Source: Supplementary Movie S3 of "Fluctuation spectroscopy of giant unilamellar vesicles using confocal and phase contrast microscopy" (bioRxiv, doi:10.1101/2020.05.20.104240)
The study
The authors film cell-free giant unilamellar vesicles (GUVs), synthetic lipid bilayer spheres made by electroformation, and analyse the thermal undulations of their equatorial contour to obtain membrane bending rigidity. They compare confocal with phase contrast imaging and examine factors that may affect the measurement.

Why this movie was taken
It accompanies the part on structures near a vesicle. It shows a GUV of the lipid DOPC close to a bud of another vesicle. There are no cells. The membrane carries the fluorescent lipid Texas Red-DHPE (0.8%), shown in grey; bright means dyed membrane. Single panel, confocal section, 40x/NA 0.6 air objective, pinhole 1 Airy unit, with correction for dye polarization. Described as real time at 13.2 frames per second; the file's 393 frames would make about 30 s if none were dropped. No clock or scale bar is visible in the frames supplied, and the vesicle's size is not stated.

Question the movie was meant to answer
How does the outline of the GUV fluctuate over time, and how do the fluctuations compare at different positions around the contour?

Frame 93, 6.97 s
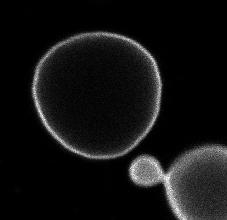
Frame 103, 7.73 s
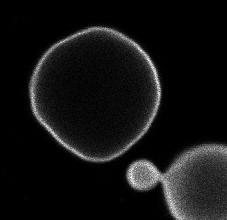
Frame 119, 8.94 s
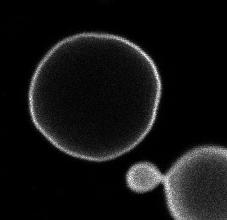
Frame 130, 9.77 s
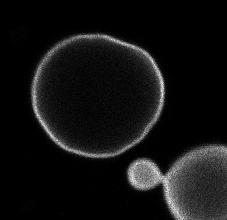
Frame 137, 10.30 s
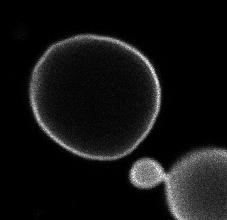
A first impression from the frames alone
Membrane brightness and sharpness seem to follow edge orientation in all three membranes, so some dye polarization effect may remain. Frames: in the large vesicle, the flank above the parent is often bright and thin (12.43, 15.23, 20.31, 26.29, 27.96 s), and so at times is the opposite lower flank (6.74, 20.31 s). The upper flank opposite the bud is often dimmer and softer (18.64, 25.46, 27.96, 29.70 s). The parent's edge beyond the neck, roughly parallel to the bright flanks, is bright and sharp, while its upper flank at the other orientation is dim and blurred in most frames. The bud's edge leading to the neck can also show a bright line (10.99, 15.23, 25.68 s). Known: linearly polarized light excites oriented lipid dyes unevenly around a contour, and the background says this was corrected. Inference: a residual orientation effect would give every membrane the same bright diagonal, and could partly explain the parent's hazy upper edge without an off-equator cut. It would matter because contrast around the contour sets the edge-detection error.

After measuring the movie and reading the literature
Vesicle brightness still follows polarization after correction
In a movie described as corrected for dye polarization, all three membranes in view remain about 1.4 to 1.6 times brighter where they face one diagonal than the other, as expected if the polarized-light effect was only partly removed.

The decisive test, rotating the polarization or the scan field, cannot be run on these files. A second test came out mixed: the tilt prediction holds in Movie S3 but overshoots in S2. With that said, the reader's point about brightness stands and the one about sharpness mostly does not.

In 3 of 3 membranes brightness has a strong twofold dependence on orientation, with the bright diagonal agreeing to within about 20 degrees. The large vesicle shows it in 393 of 393 frames, the parent in 391 of 393 and the bud in 326 of 393. Amplitudes are about 0.20 for the large vesicle, 0.23-0.24 for the parent's visible arc and 0.18 for the bud rim. The axes are not identical: the bud lies near -10 degrees, the parent near -20 to -27, and the parent's drifts during the movie. The bud fit also changes with the radial band chosen, as might be expected for a small sphere filled with out-of-focus light.

In the large vesicle I separated orientation from place. At fixed contour points, brightness changes with the small thermal tilts as the twofold law predicts, gain 0.92 (CI 0.75-1.21). This argues against a dye patch or shading. Residual polarized excitation of oriented TR-DHPE is the best explanation. Whether the light was imperfectly circular or the detection path biased is untested.

Softness in the large vesicle has one lobe, upper left, and grows late. That suggests tilt or an off-equator cut. The parent's upper edge is both dimmer and broader, so polarization may explain its dimness but does not replace a sectioning explanation.

Movie S2, also called corrected, has a weaker term, 0.062, on another axis in 98 of 98 frames, and a tilt gain of 1.60, so something beyond a plain twofold law acts there. With two recordings, uneven correction is only a suggestion.

The source paper describes the effect, shows it in Fig. 8 and reports a 3 kBT shift when uncorrected. Fig. 6, for this movie, plots fluctuations, not brightness. Orientation-dependent brightness of dyed vesicles is well known. New is only the measured residual.

The consequence looks small in my tracking: about 8% in centroid noise, with a positive control; outer-edge noise follows no simple brightness rule. Dimness alone does not reproduce excess kurtosis opposite the bud.

Verdict: a measurable imaging artefact of a known kind; a caution, not a discovery.

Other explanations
1. Uneven dye or lipid patch: against, shared diagonal in 3 of 3 membranes, and brightness at fixed positions follows tilt. About 2%.
2. Field shading: should be one-lobed; large-vesicle peak harmonic 1 is 0.04 against 0.20. About 2%.
3. Scan motion blur or bidirectional mismatch (bidirectional scan): should have a horizontal or vertical axis and conserve integrated intensity. Unlikely in S3, about 3%. For the weak, nearly horizontal S2 term it is less firmly excluded.
4. Off-equator cut: likely contributes to the one-lobed softness, but is not expected to give the same stable twofold brightness in three membranes. About 3% as main cause of brightness.
5. Bud fluorescence: confined to the facing sector; removing it leaves the fit.

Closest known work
Nearest: the source preprint (10.1101/2020.05.20.104240, opened): same dye, objective and effect, described as corrected. Left as new: only the measured residual in the 'corrected' Movie S3 and its different axis in S2.
PMC7881160 (opened at passages): DiI-GUV dichroism plotted and fitted against membrane orientation; same law, other dye, deliberately polarized light.
PMC6744421 (opened at passages): attributes contour brightness variation of Fast-DiIC18 in plasma membrane vesicles to 'optical polarization effects'; no measured residual after correction in the passages read.
PMC6647120 (opened at passages): confocal linear dichroism method, background only.
PMC3386959 (opened at passages): Laurdan GP, not a test of this.

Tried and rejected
Contour noise: centroid roughness 0.077-0.079 px in bright and 0.082-0.086 px in dim sectors, about 8% apart; photon thinning to 60% raises it 14-21%, so the test responds. Its twofold phase, 47 deg, is about 20 deg off the dimmest direction. Outer-edge roughness goes against a simple brightness rule: 0.370 and 0.432 px in the bright sectors, 0.521 and 0.377 px in the dim ones. A smoothed tracker showed no difference, but smoothing limits it. The authors' Sobel detector was not tested.
Fig. 6 kurtosis: in my contours 3.2 in the dim sector at 68 deg near the bud, 2.5 in the equally oriented dim sector opposite, so dimness alone does not give it; 393 frames and my tracker, not their analysis.
The integrated dip near 50 deg in a check is a baseline artefact of the bud.
Tilt gain in S2 did not match 1.

